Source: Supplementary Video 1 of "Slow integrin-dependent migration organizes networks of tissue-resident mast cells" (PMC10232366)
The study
The authors culture mast cells from mouse bone marrow and also examine mast cells in mouse ear skin. They ask what role integrins, the receptors that bind extracellular matrix, play in mast cell behaviour. To interfere with integrins they delete talin-1 (Tln1), a protein that binds integrin tails and couples them to actin.

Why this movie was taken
It compares wild-type (WT) and Tln1−/− cultured mast cells on flat surfaces coated with fibronectin, a matrix protein. Cells were coated with anti-DNP IgE, then DNP–HSA was added to trigger the IgE receptor FcεRI; imaging began immediately. Lifeact-GFP labels F-actin, shown in a dark-red to yellow-white intensity scale. Live spinning-disk confocal z stacks. Each genotype is labelled on screen, WT first, Tln1−/− at the end. Three views: top view (x,y), side view (z), and focal planes (orthogonal sections with crosshairs). The frames print 'Time interval 7min'; whether this is frame spacing or something else is unclear. The related figure covers 20 min after stimulation. No scale bar is visible in the two frames checked.

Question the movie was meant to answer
How do cell shape, contact with the surface and actin behave over time after stimulation, with and without talin-1?

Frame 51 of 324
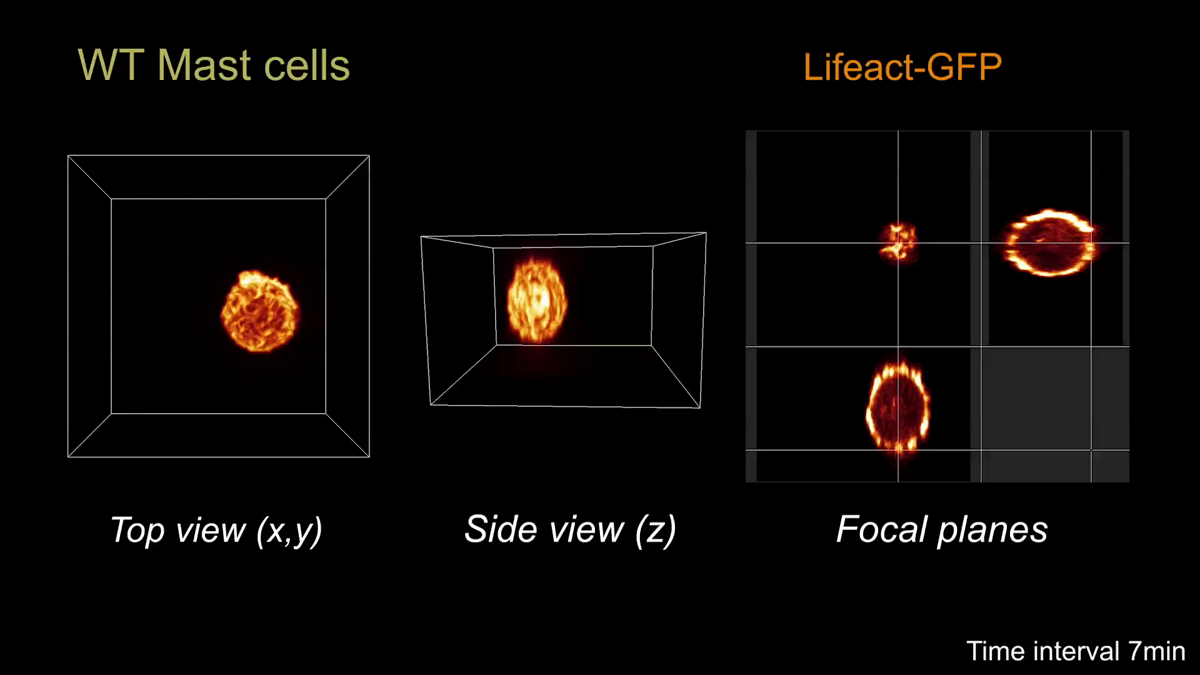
A mast cell carries IgE on its surface receptor FcεRI, and antigen that cross-links this IgE triggers signalling, granule release and actin remodelling. The same signalling is known to activate integrins from inside the cell. Talin-1 binds their cytoplasmic tails, switches them into a high-affinity state and couples them to F-actin, so that a cell can grip fibronectin and spread against it. Here DNP–HSA has just been added to cells carrying anti-DNP IgE, and the comparison with Tln1−/− cells will ask which shape and actin changes need that link.

This wild-type cell is still rounded and has barely engaged the matrix. Lifeact-GFP shows F-actin concentrated in a cortical shell around a dim interior, and the surface is covered in short ridges and folds, probably the microridges and ruffles typical of mast cells. The horizontal section, set near one pole of the cell, presumably the fibronectin-facing one, cuts only a small, patchy cluster of actin, far narrower than the cell's middle. No broad lamella surrounds it. The tall oval profile fits an unspread cell, although axial blur probably exaggerates its height. One frame cannot show whether the brighter bump at the cell's edge is a stimulated ruffle or was there beforehand.

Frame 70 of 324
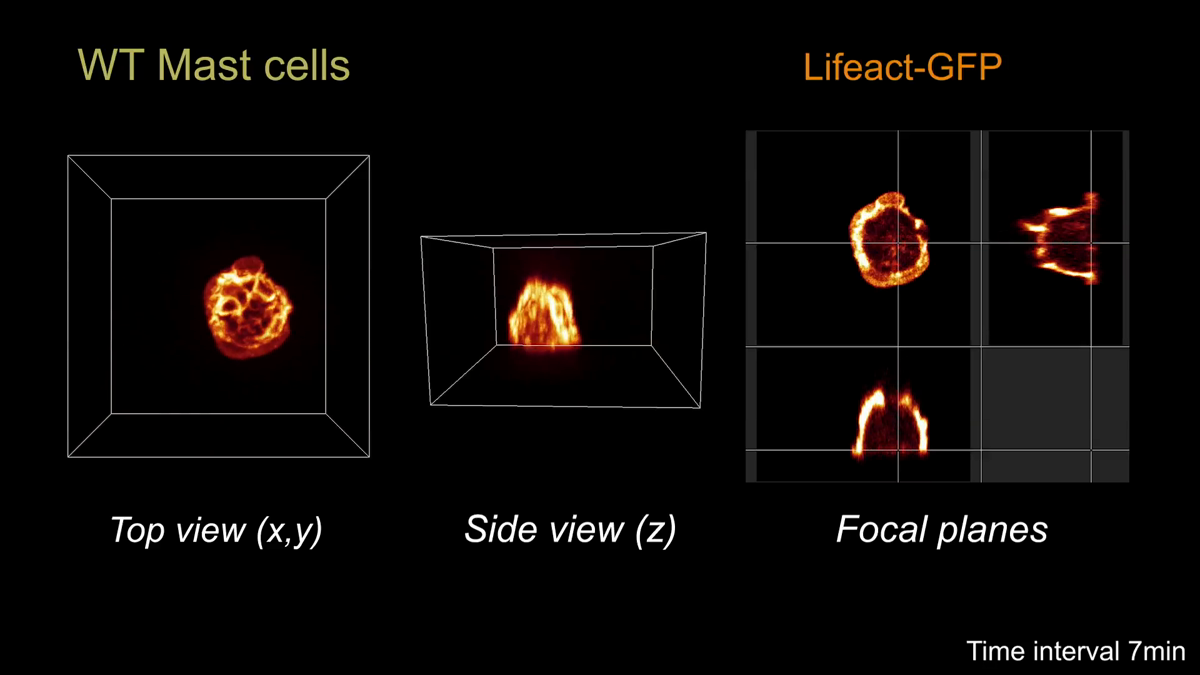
The wild-type cell has now engaged the fibronectin and begun to spread, which confirms that the sectioned pole faces the matrix. Its patchy basal actin first widens and opens into a peripheral ring with a dim centre. Only later does a thinner F-actin sheet push out beyond that ring, furthest on two opposite sides. Meanwhile the tall oval becomes a shorter, broad-based dome, as the cell redistributes its volume over the growing contact.

Passive settling could widen the footprint, but the late, uneven rim points to active protrusion, probably branched actin polymerizing at the edge while integrins grip the matrix beneath. Similar central actin clearing is known at the contacts of other spreading immune cells. The fine surface folds have given way to fewer, thicker ridges, some curved into loops, so the upper cortex is reorganizing too; unfolding membrane may help supply the spreading base. Whether this spreading needs talin-1 awaits the Tln1−/− cells.

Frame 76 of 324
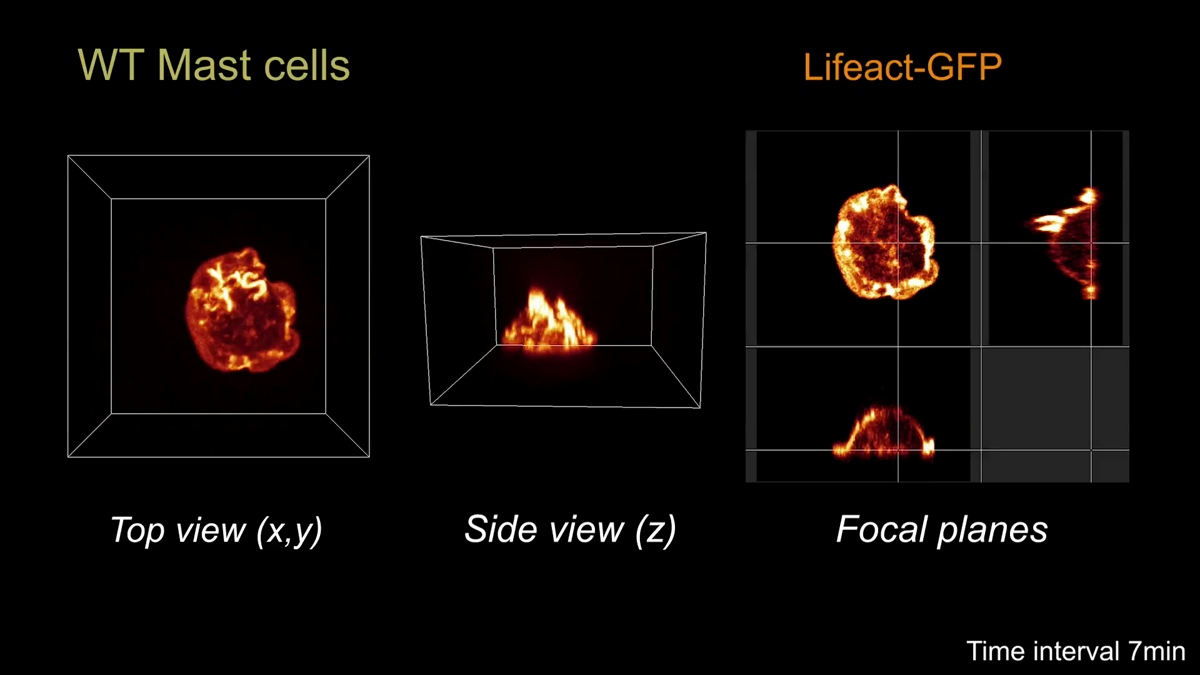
The wild-type cell is flattening onto fibronectin, shifting from a steep-walled dome to a low mound as its contact area grows by about 60%. The base spreads steadily rather than in one burst, and the basal ring broadens into a lobed rim. One indentation persists where the edge lags, so protrusion is locally controlled, perhaps by uneven adhesion.

F-actin is also redistributing. Lifeact-GFP stays bright at the cell's foot while the upper cortex thins and dims, so bleaching alone cannot explain the loss. Probably cortical filaments disassemble or are stretched thin while new ones assemble at the matrix-facing edge. The thick dorsal ridges vanish from much of the surface and the remainder gather in an off-centre cluster, consistent with folded membrane being drawn into the spreading base.

The centre of the contact is no longer so clear: patchy actin reappears there, so the earlier clearing was partial and transient. Whether these patches are adhesions cannot be told from Lifeact alone.

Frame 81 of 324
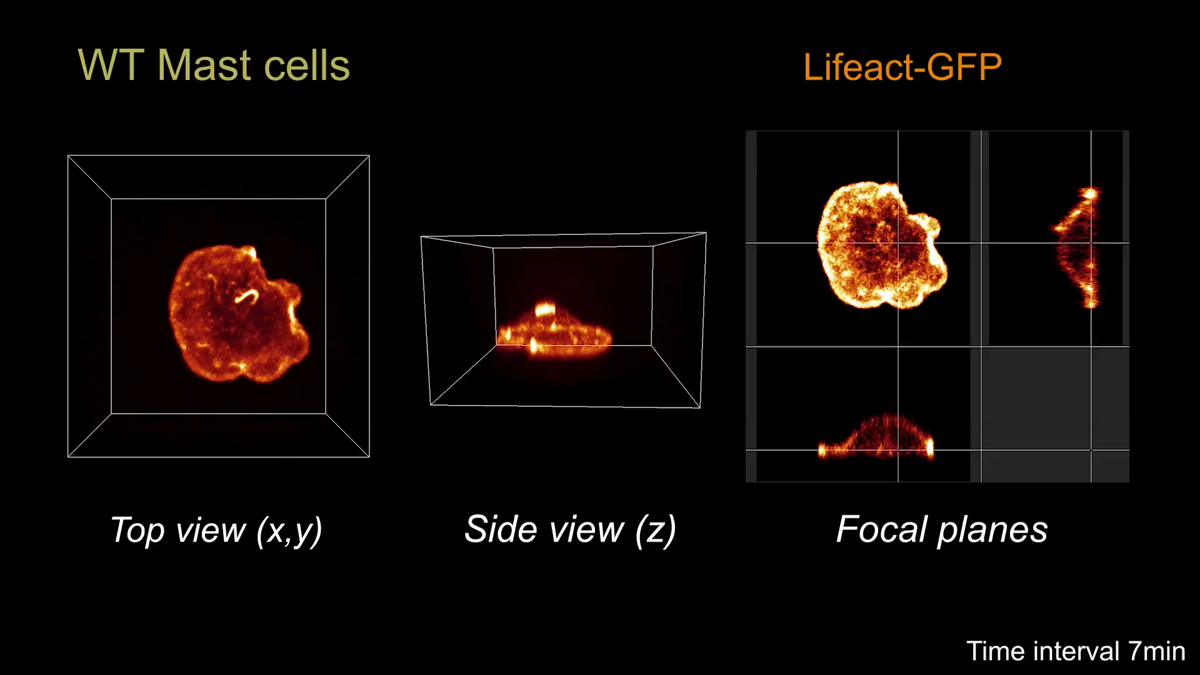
The wild-type cell now spreads asymmetrically, pulling out a thin actin-rich lamella on one flank while the opposite edge stalls. In section it is becoming a low dome, presumably holding nucleus and granules, with a flat skirt that lengthens steadily along the fibronectin. At the stalled edge F-actin stands as a bright, upright wall that barely advances while lobes bulge on either side. Probably actin still assembles there but pushes upward as a ruffle, or contractile filaments bow the edge inward between better-anchored lobes; Lifeact cannot separate these.

The remaining dorsal ridges shrink and merge or disappear until one short, curved fold persists. Their loss lowers the profile more than the dome itself sinks, so much of the earlier peaked height was folds rather than cell body. The folds vanish as the contact area grows by more than a third, again consistent with them supplying membrane. The basal actin band broadens under the lamella, while the centre stays dimmer and patchy.

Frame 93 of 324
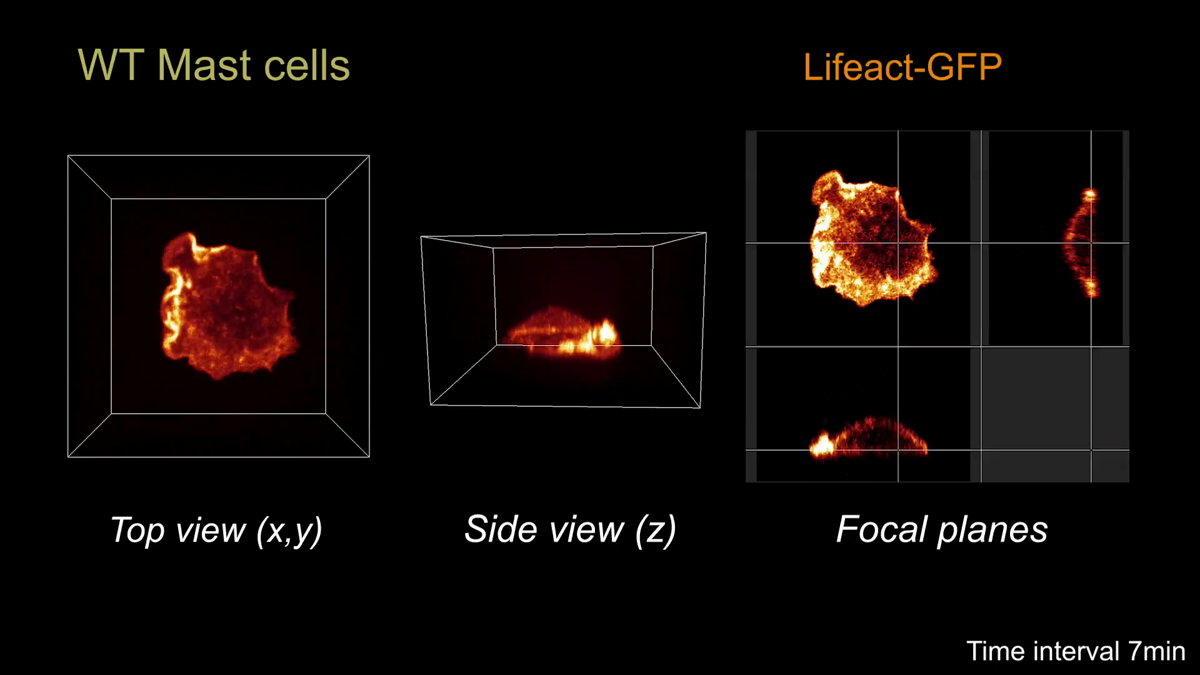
The wild-type cell switches from outward spreading to ruffling at its leading flank. Its lamella first advances slightly, then stalls, and its margin lifts off the fibronectin: in section an F-actin-rich flap tilts up, stands upright, shifts inward over the lamella and finally slumps into a thick, bright mound. This fits a lamellipodium that keeps polymerizing actin where its adhesions fail, so that the sheet buckles upward or contraction peels it back; the movie does not show which. Rearward actin flow could contribute, but the study reports no measurable flow in WT lamellipodia confined under agarose, and it cannot be measured here. Talin-1 evidently does not guarantee that every protrusion stays attached.

Beside the ruffle, a small lobe pushes out. The opposite edge retreats a little and its upright actin wall shrinks, so the footprint shifts toward the active flank rather than growing. The outline becomes scalloped, with concave stretches between pointed corners, suggesting tension between better-anchored sites. The last dorsal fold disappears early, yet the dome's height barely changes. Basal actin thins beneath the dome while remaining dense around it, renewing the earlier central clearing.

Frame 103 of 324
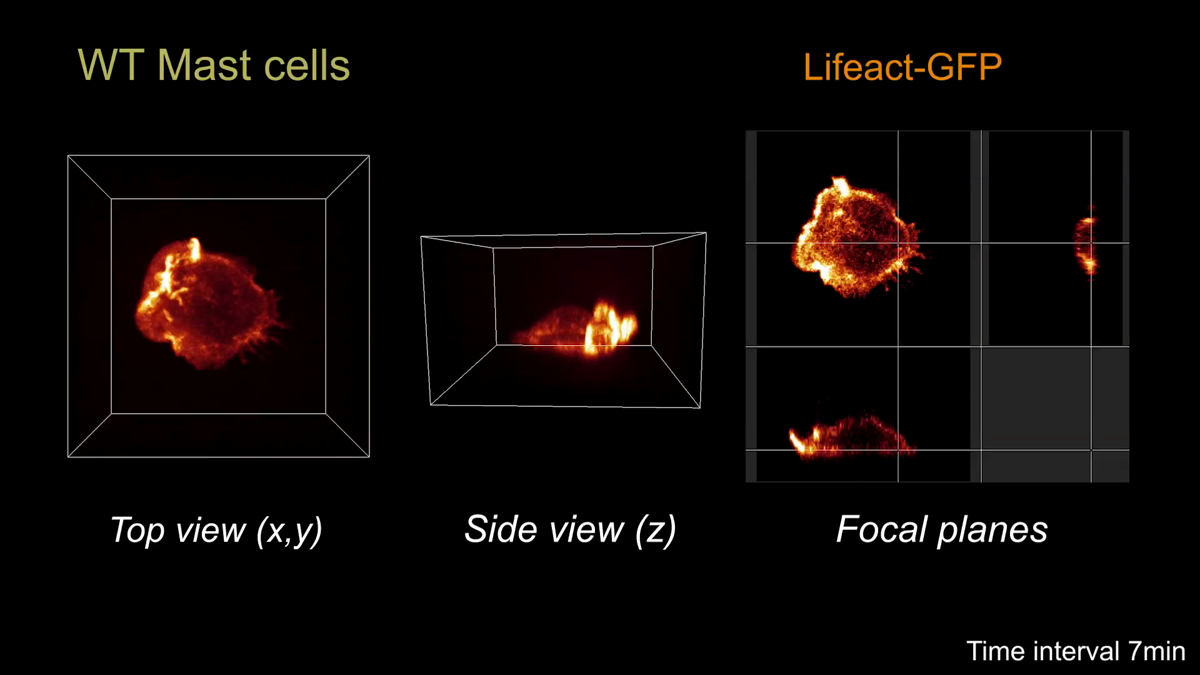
The wild-type cell is polarizing and beginning to shift toward its active flank through repeated cycles of protrusion and ruffling. The slumped actin mound rises into a narrow upright wall, then a thin new lamella pushes out along the fibronectin from beneath it and fills with F-actin. Last, this lamella's margin tilts upward in turn, while the older wall behind it dims and breaks up. The earlier stall was therefore one phase of a cycle: actin probably keeps polymerizing at the front, but each new sheet adheres only partly.

Nearly every other side draws in. The edge opposite the active flank withdraws furthest, leaving thin actin spikes within the area it formerly covered. They are probably retraction fibres, tethered where adhesions still hold, although filopodia are possible. The dome shifts the same way, by roughly a tenth of the footprint's width, while the contact loses about a fifth of its area. The cell is therefore giving up matrix faster than its new lamella gains it. The cross-section's still sharper shrinkage mostly reflects a fixed plane now cutting nearer the rear, not collapse of the cell.

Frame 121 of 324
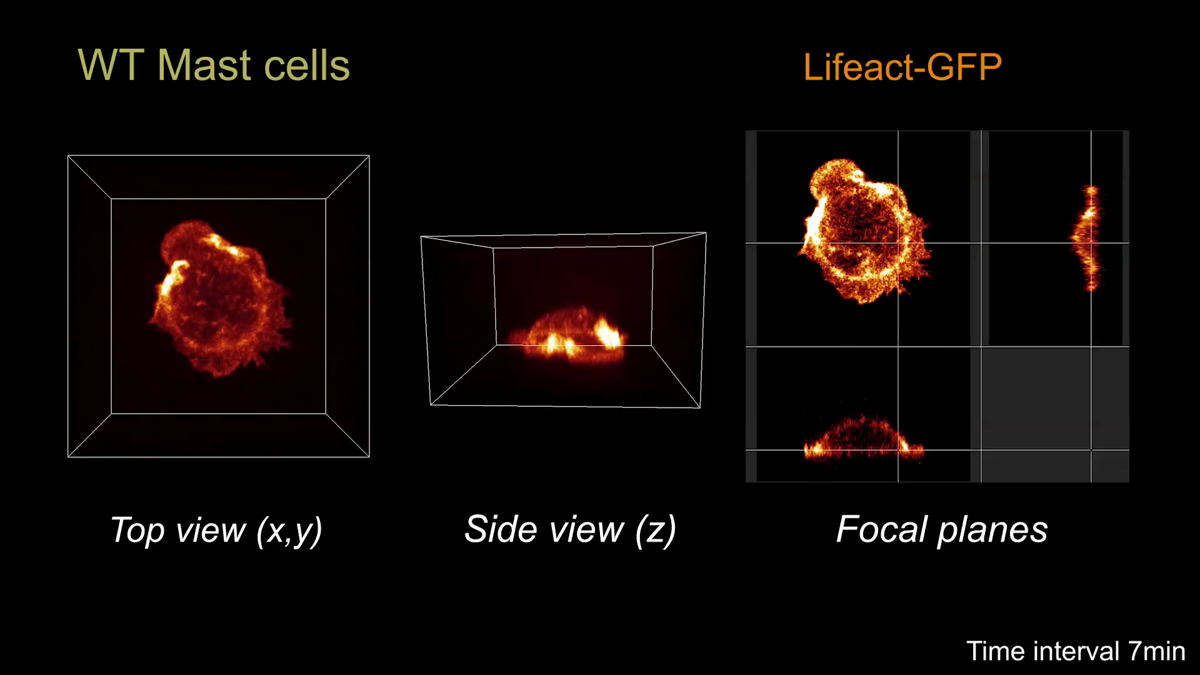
The wild-type cell abandons its single ruffling front and spreads again in several directions, so the earlier shift toward one flank was temporary, not sustained migration. First the flank's actin walls rise, then the outer one arches outward and folds down onto the matrix side. It briefly encloses a loop, perhaps a macropinocytic cup, though no internalized vesicle is visible. The bright mound then compacts against the edge and shrinks.

As it declines, the formerly retracting side advances: a thin, spiky-edged actin skirt fills in around the spikes seen earlier, possibly using still-tethered retraction fibres as footholds. Last, a rounded lamella bulges out beside the old ruffle, with dense F-actin at its base. Protrusion thus moves around the perimeter, perhaps because sites compete for a limited pool of actin or its activators.

A dense actin ring now clearly separates this skirt from the dimmer centre. In section it sits at the dome's foot, where it could be a contractile arc or actin coupled to adhesions.

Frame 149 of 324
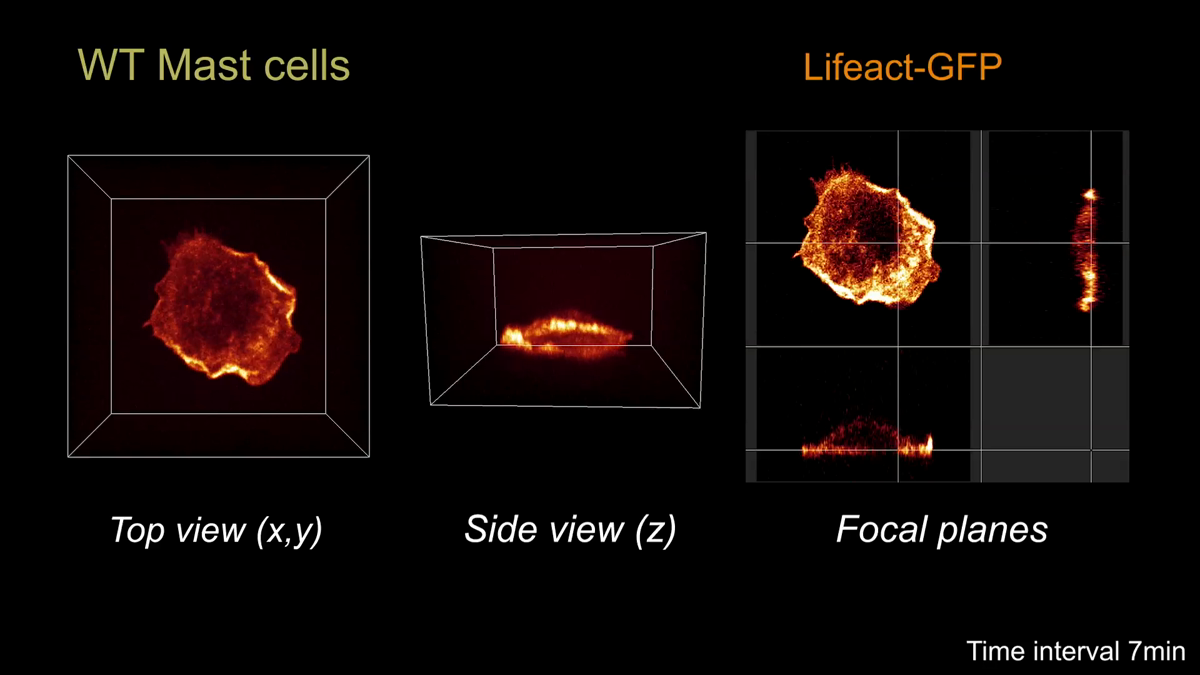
The wild-type cell moves its protrusive activity across its perimeter again. The new lobe extends first, then its margin brightens and crumples as it narrows. It finally withdraws into the body, leaving fine spikes that are probably retraction fibres. A tall F-actin wall beside the lobe rises and fades well before the lobe's final withdrawal.

The opposite skirt at first pulls back between its spikes. It then fills the gaps and advances as a broad, smoother lamella, supporting the idea that spikes can serve as tethered footholds. This advance begins while the lobe still has nearly its full reach, and the flank beside the lobe bulges outward in the same period, so protrusion does not simply swap from one side to the other. Competition for actin, its activators or membrane could still contribute, but these timings do not require it. The skirt's leading edge then brightens into an upright ruffle along the scalloped rim, so this side enters the same cycle.

The dense ring at the dome's foot spreads into a wide, mottled actin band around the persistently dim centre, so it was a transient arrangement rather than a fixed boundary. The dome sinks slightly while the cell stays well spread.

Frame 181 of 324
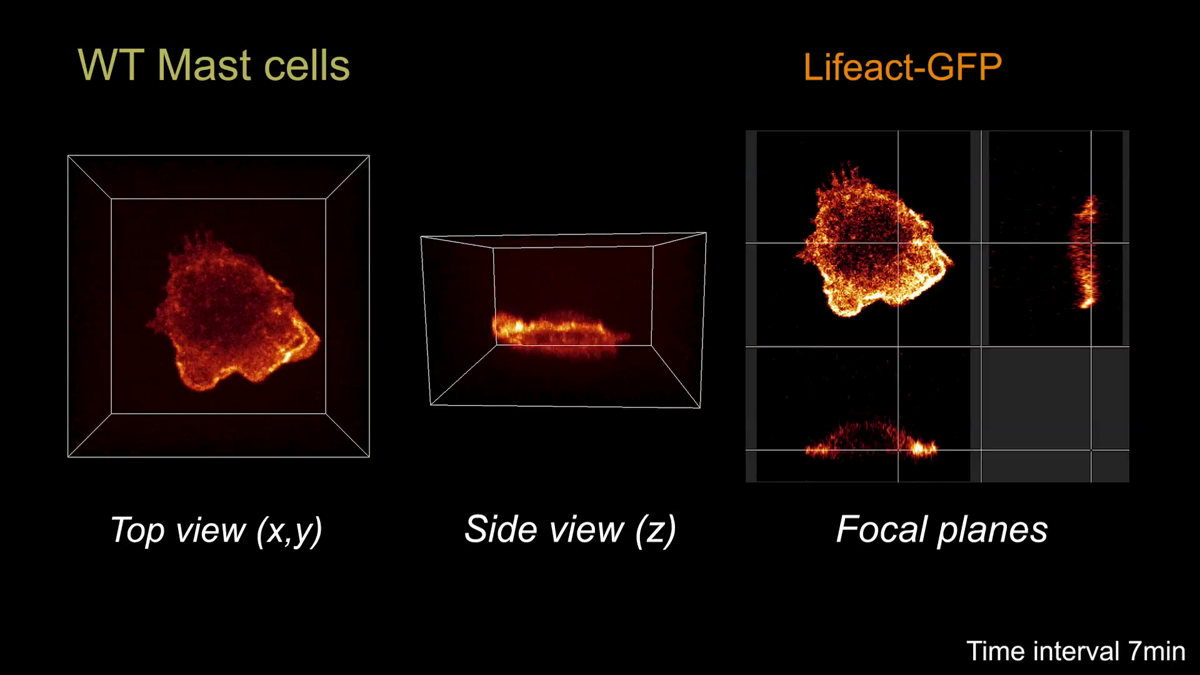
The wild-type cell turns its ruffles back into matrix-hugging lamellae, so an upright ruffle does not commit an edge to retraction. On the recently advanced side, the upright F-actin wall drops to a flat rim in section and small lobes bulge out along it. The neighbouring ruffle goes through the whole sequence: it first rises as a thin, tall F-actin sheet, then leans inward and slumps into a thick, bright mound. The mound then disappears as two lobes, one rounded and one pointed, push out on either side of a concave edge. That edge is probably held under tension between better-anchored sites, with actin recycled into the lobes, although Lifeact cannot trace individual filaments.

On the far side, the margin recedes and exposes a comb of thin spikes, strengthening the retraction-fibre reading. The pointed lobe's rim then becomes a double actin band around a dimmer pocket, probably another fold. Gains and losses cancel, so the contact area ends almost unchanged.

The recording of this cell ends at about frame 162 and its last image is then held, so the stillness that follows is not a halt in actin dynamics. The cell is still well spread at this point, with a low dome and dim contact centre.

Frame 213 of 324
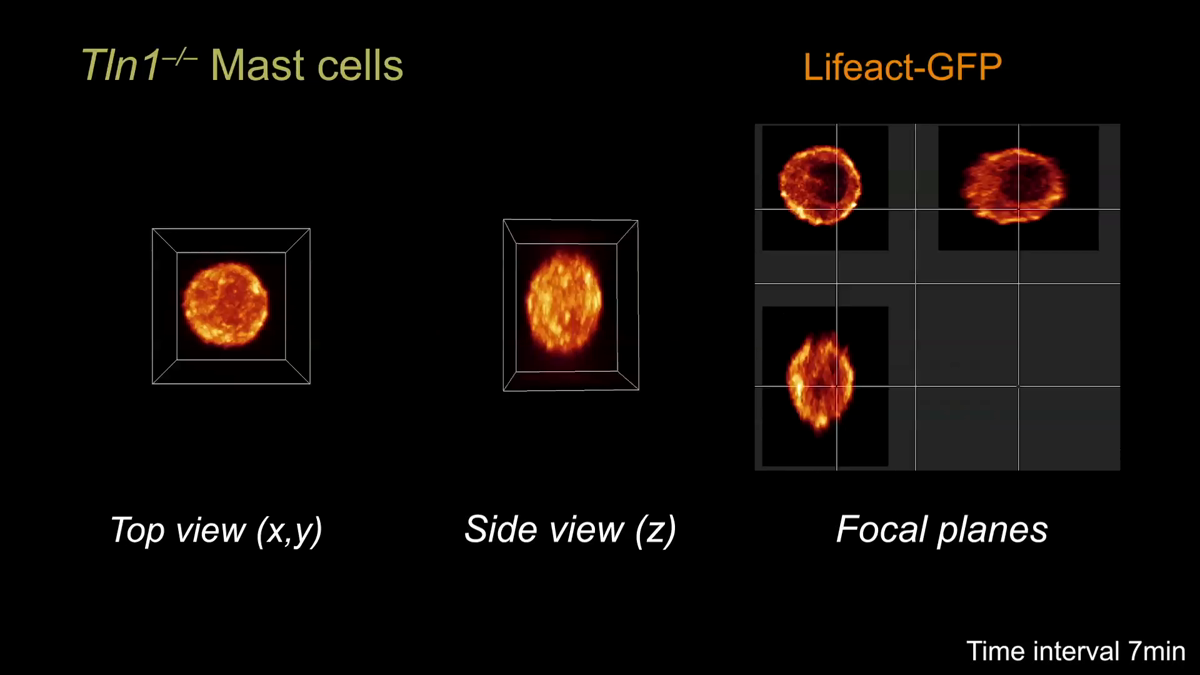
The movie now moves to a different cell, one lacking talin-1. It is round and shows no lamella, basal skirt or retraction spikes. The WT cell also began rounded, so as this is the start of the Tln1−/− sequence, its shape is not yet evidence of a spreading defect. The test is whether this cell later flattens on fibronectin.

Without talin-1, the cell still assembles a continuous F-actin cortex, with brighter patches of Lifeact-GFP around its rim. Talin is therefore not needed to build cortical actin, as expected for a protein that couples actin to integrins. An off-centre dim pocket, visible in two planes, is probably the nucleus, with weaker mottled signal in the surrounding cytoplasm. The horizontal section cuts near mid-height, so unlike the WT basal sections it says nothing about the matrix contact. The tall, pointed profile is probably exaggerated by axial blur.

